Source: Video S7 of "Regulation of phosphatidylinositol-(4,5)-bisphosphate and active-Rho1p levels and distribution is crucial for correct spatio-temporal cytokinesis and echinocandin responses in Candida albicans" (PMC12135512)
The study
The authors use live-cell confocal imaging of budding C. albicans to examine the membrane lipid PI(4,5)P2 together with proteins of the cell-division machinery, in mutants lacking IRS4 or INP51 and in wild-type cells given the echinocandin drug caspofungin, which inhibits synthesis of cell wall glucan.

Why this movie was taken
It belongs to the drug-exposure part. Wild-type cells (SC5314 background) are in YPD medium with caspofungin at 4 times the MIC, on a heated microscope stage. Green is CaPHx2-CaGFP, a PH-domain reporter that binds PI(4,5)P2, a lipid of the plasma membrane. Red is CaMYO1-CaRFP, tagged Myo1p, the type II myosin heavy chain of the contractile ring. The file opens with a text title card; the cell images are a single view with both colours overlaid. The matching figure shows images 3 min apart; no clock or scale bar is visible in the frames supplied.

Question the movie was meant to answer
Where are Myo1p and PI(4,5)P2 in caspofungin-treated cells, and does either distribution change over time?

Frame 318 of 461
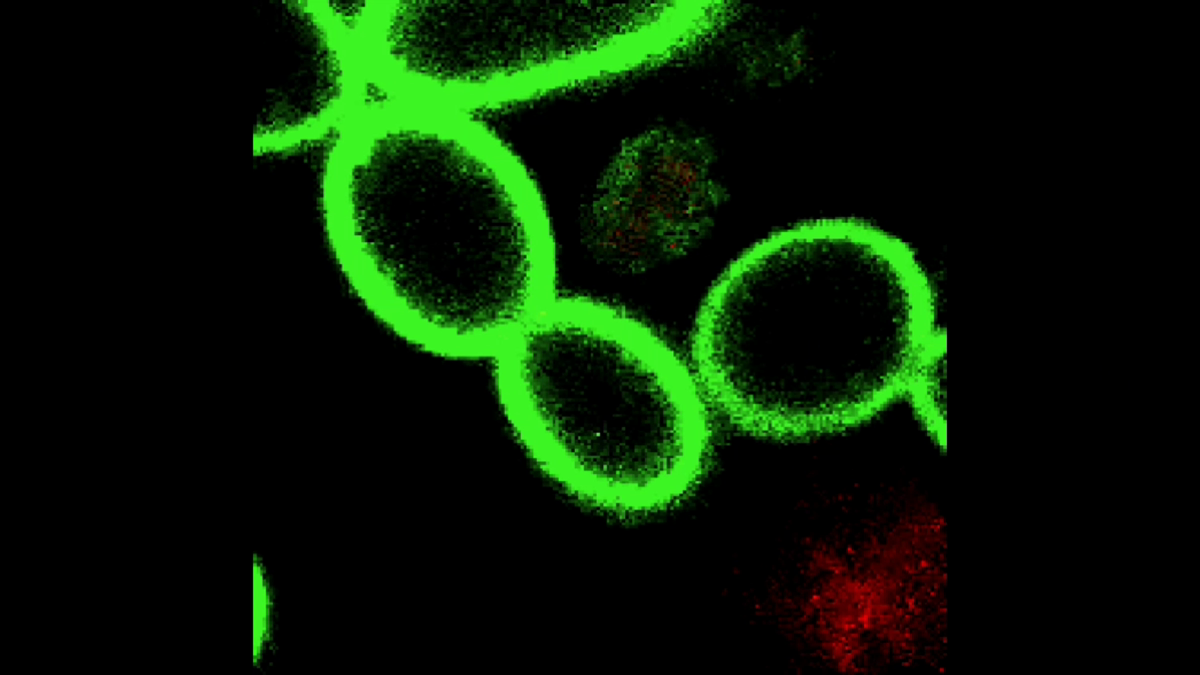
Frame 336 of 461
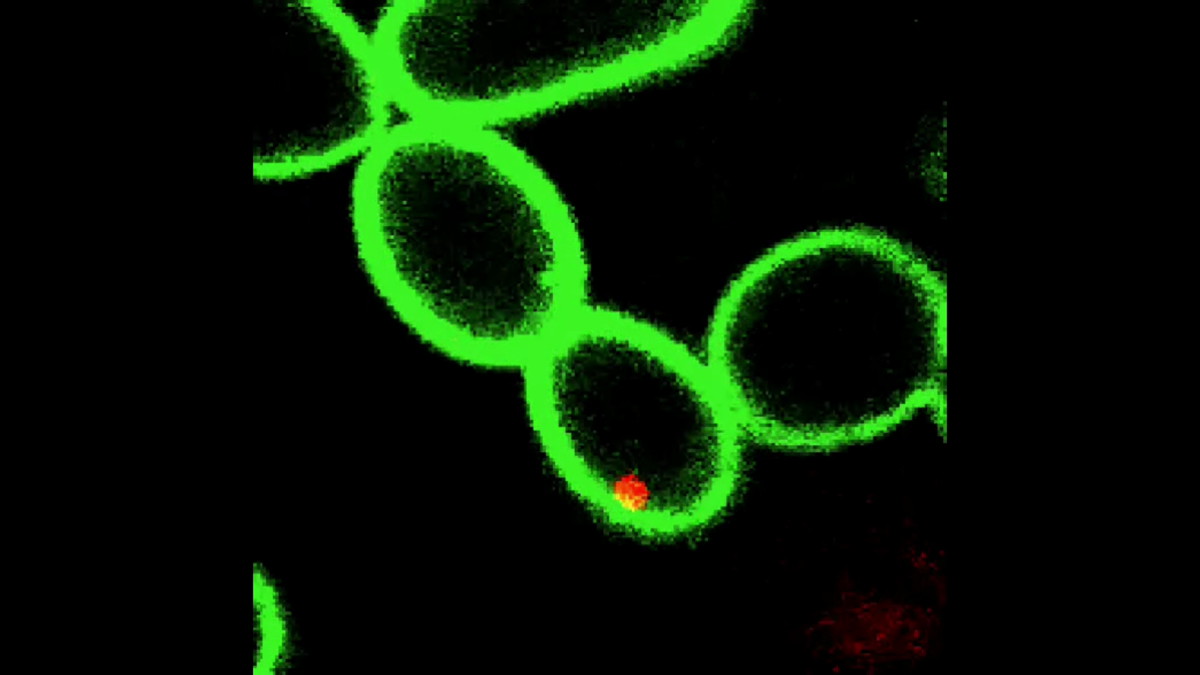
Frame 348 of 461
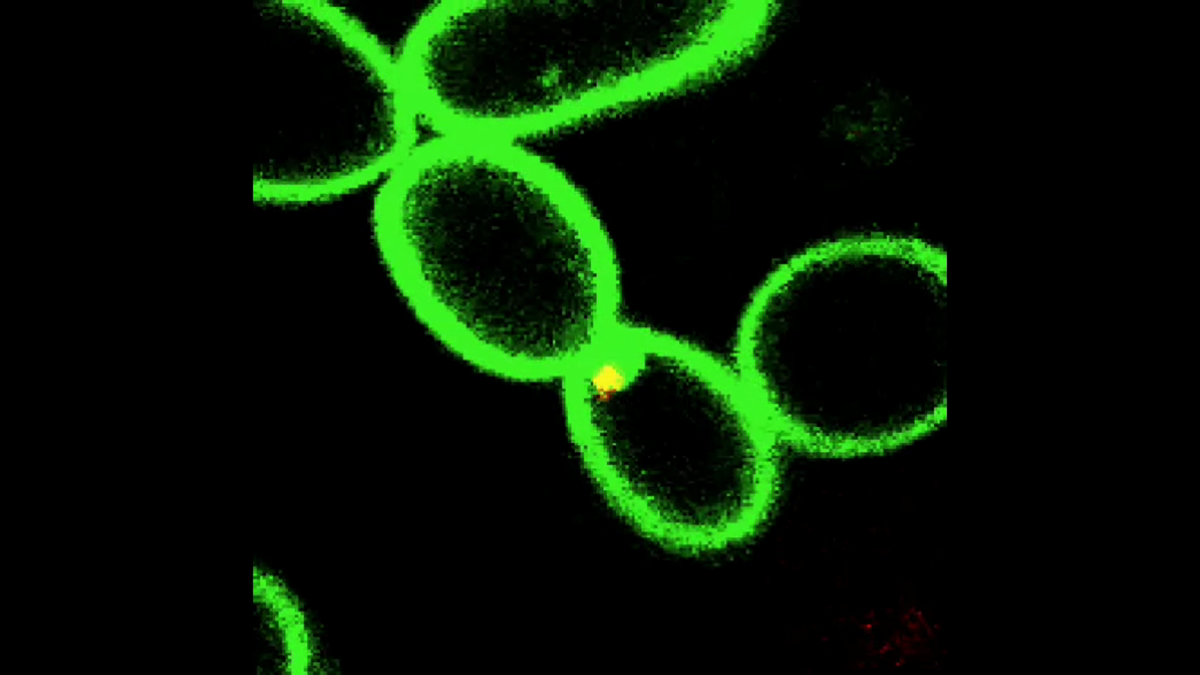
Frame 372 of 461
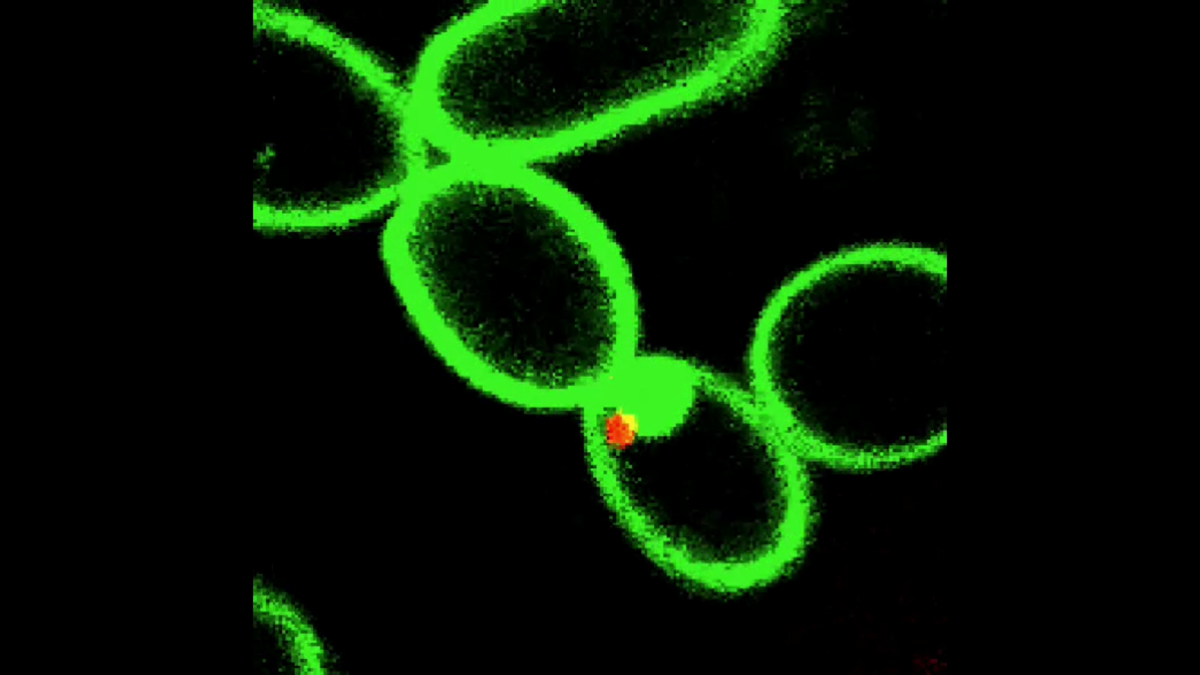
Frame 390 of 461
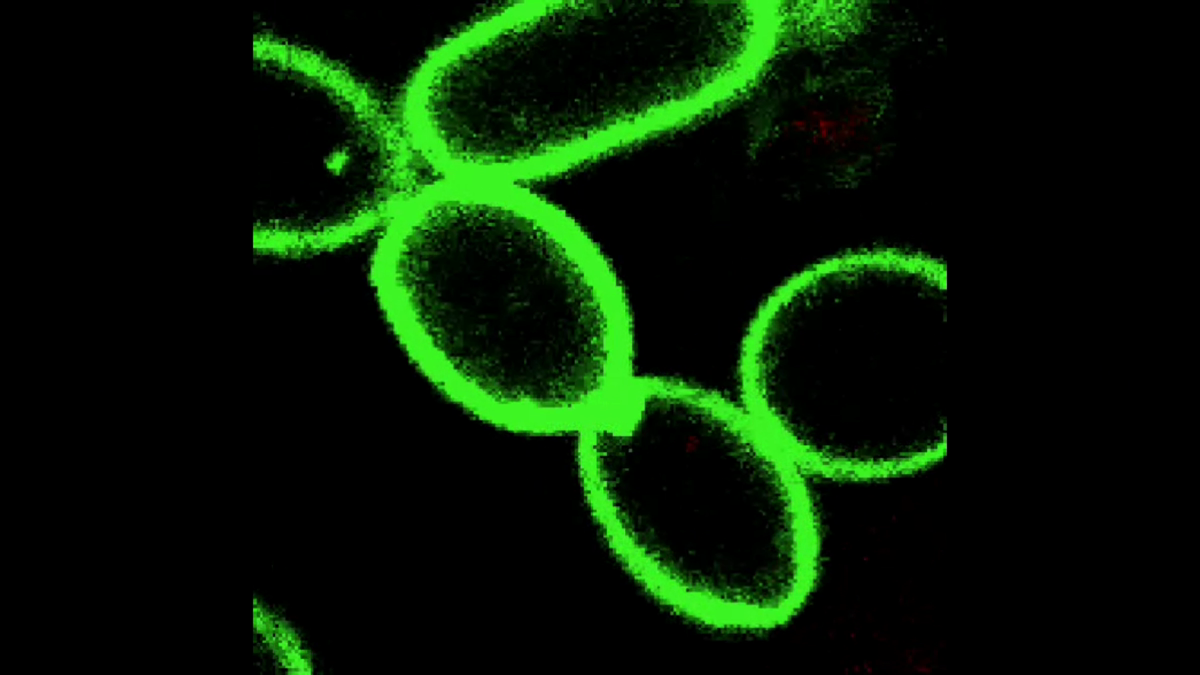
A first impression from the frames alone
Myo1p arrives before a one-sided PI(4,5)P2 ingrowth that expands only into the smaller cell. Frames: the junction has no large bulge at 336. By 348 Myo1p is there with a PI(4,5)P2 bulge, and by 372 the bulge is a large rounded mass. The notes place Myo1p there one image before the bulge. The larger cell's side of the same junction makes no matching mass, and the mass is off the cell axis. Inference: this could be an eccentric, daughter-side septation attempt, with membrane or wall material added from one side. Established: echinocandin-treated C. albicans can survive by making chitin-rich salvage septa, so a misplaced wall-building site is plausible. Rim saturation could hide an earlier, weaker lipid enrichment.

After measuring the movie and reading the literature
Myosin spot beside a one-sided membrane bulge
In one drug-treated yeast pair, a myosin spot sits at the division site while a temporary lipid-rich bulge grows into the smaller cell, but the junction was already thickening before the spot arrived, and the paper's own figure shows the event.

The claim that Myo1p comes before the lipid is not established, and the main test of it came out mostly against it. What stands is narrower: in 1 of 1 junction, in one caspofungin-treated pair, a transient PI(4,5)P2-marked bulge entered the smaller cell beside a Myo1p spot.

Myosin II gathers at the neck when a budding yeast divides. The movie is about 24 images, each held for about six frames, 3 min apart by Fig 7. One Myo1p spot lies at the far pole of the smaller cell at 332, its side at 338, and the junction from 344. The smaller cell's junction-side concavity is 179-254 px2 up to 344, 676 at 350, 2117 at 380 and 737 at 392. The larger cell's side is 263-496 px2 over 338-386, against 242-324 before, with no matching mass. An earlier, unstable ellipse measure did give larger-cell excesses at some images. The mass is hollow at 380-386, more like a membrane pocket than a plate (inference).

On order, the protrusion follows the spot by one image, as the reader said. But junction green, less two rims, had already thickened by about 20 px between 326 and 338, before the spot arrived. Changing focus may contribute, and about half of the bright green is near saturation.

Other movies are mixed. In mutant S3c without drug, patches appear by eye on one side of a junction holding Myo1p, but my measure there shows green already high when Myo1p arrives. In S8, with caspofungin, the followed junction received Myo1p without a large bulge. That is 2 of 3 arrivals, two of them scored by eye.

The pole-to-junction move matches the paper's account of wild-type Myo1p and S3a by eye. Expression from an ectopic ADH1-promoter cassette may affect the spot.

Fig 7 shows this very event, described as Myo1p mislocalizing with PI(4,5)P2 after cytokinesis and fading by 30 min. The paper does not state the sidedness or Myo1p order. Fig 8 was not opened as an image; its legend and movie were. Salvage septa in the nearest septum paper come from pre-treated chitin-synthase mutants.

Untested: wall material, septum completion, drug dependence, any causal role of Myo1p, and any preference for the daughter side. Eccentric septation remains possible but unproved.

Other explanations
(a) Eccentric septation or a salvage septum (about 15%). For: septum-like invaginations under caspofungin, as the source paper recounts its earlier work; salvage septa lie proximal to the neck. Against: rounded, hollow at 380-386, mostly gone by 392, never spanning the cell. Wall material untested.
(b) Ordinary septum cut obliquely, or focus change (about 10%). For: one plane, and the field is changing over 320-344. Against: concavity rises about 8- to 12-fold on one side of one cell while side rims stay at 24-36 px (threshold 110).
(c) A mobile particle of ectopically expressed Myo1p-RFP, incidental to the bulge (about 5%). For: ADH1-promoter cassette; a single compact spot at pole, side and junction. Against: near the junction in eight successive images (344-386).
(d) Other or unresolved (about 5%).
Separate claim, Myo1p first and causal: not supported. Junction thickening at 326-338 precedes the spot; the later protrusion by one image is compatible with it but cannot show cause.

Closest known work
Nearest: PMC12135512 (source, opened): same cells, event, colocalization and timing. Left unstated there: the sidedness and the Myo1p order, of which the order is not established here either. So what is left is one bulge, in one cell pair, confined to one side.
PMC2271054 (passages opened): salvage septa proximal to the neck in a chs1 chs3 mutant grown with CaCl2 and calcofluor; no PI(4,5)P2 or Myo1p in the passages read.
PMC12173370 (review, passages opened): caspofungin makes septins accumulate dynamically at PI(4,5)P2 sites; no myosin order in the passages read.
PMC3421880 (Badrane 2012): not in the open collection, not read. The same group's follow-up was searched for by title and not found. Either could already show one-sided ingrowths.

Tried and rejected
Ellipse fits to each cell's interior were unstable and included excesses in the larger cell (566 px2 at 338, 1001 at 380, 351-614 at 398, 404 and 428); replaced by hull concavity, chosen after seeing the fits fail. Junction thickness is erratic at single images (368, 392, 398), so only the 320-356 trend is used. A residual ring before 344: red excess 21 at 320 and 23 at 332 against control maxima 16 and 21, so neither claimed nor excluded. That test also misses the visible spot at 386, outside its 30 px window. S3c: the patch measure fails to show green rising after Myo1p. Peak green over rim is 1.52 at 927, 1.96 at 933 and 2.22 at 945, already as high as at 963-981 (2.03-2.25), with overlapping rims included. Patch onset after Myo1p in S3c is therefore an impression by eye and does not support the order. S8 was not measured.

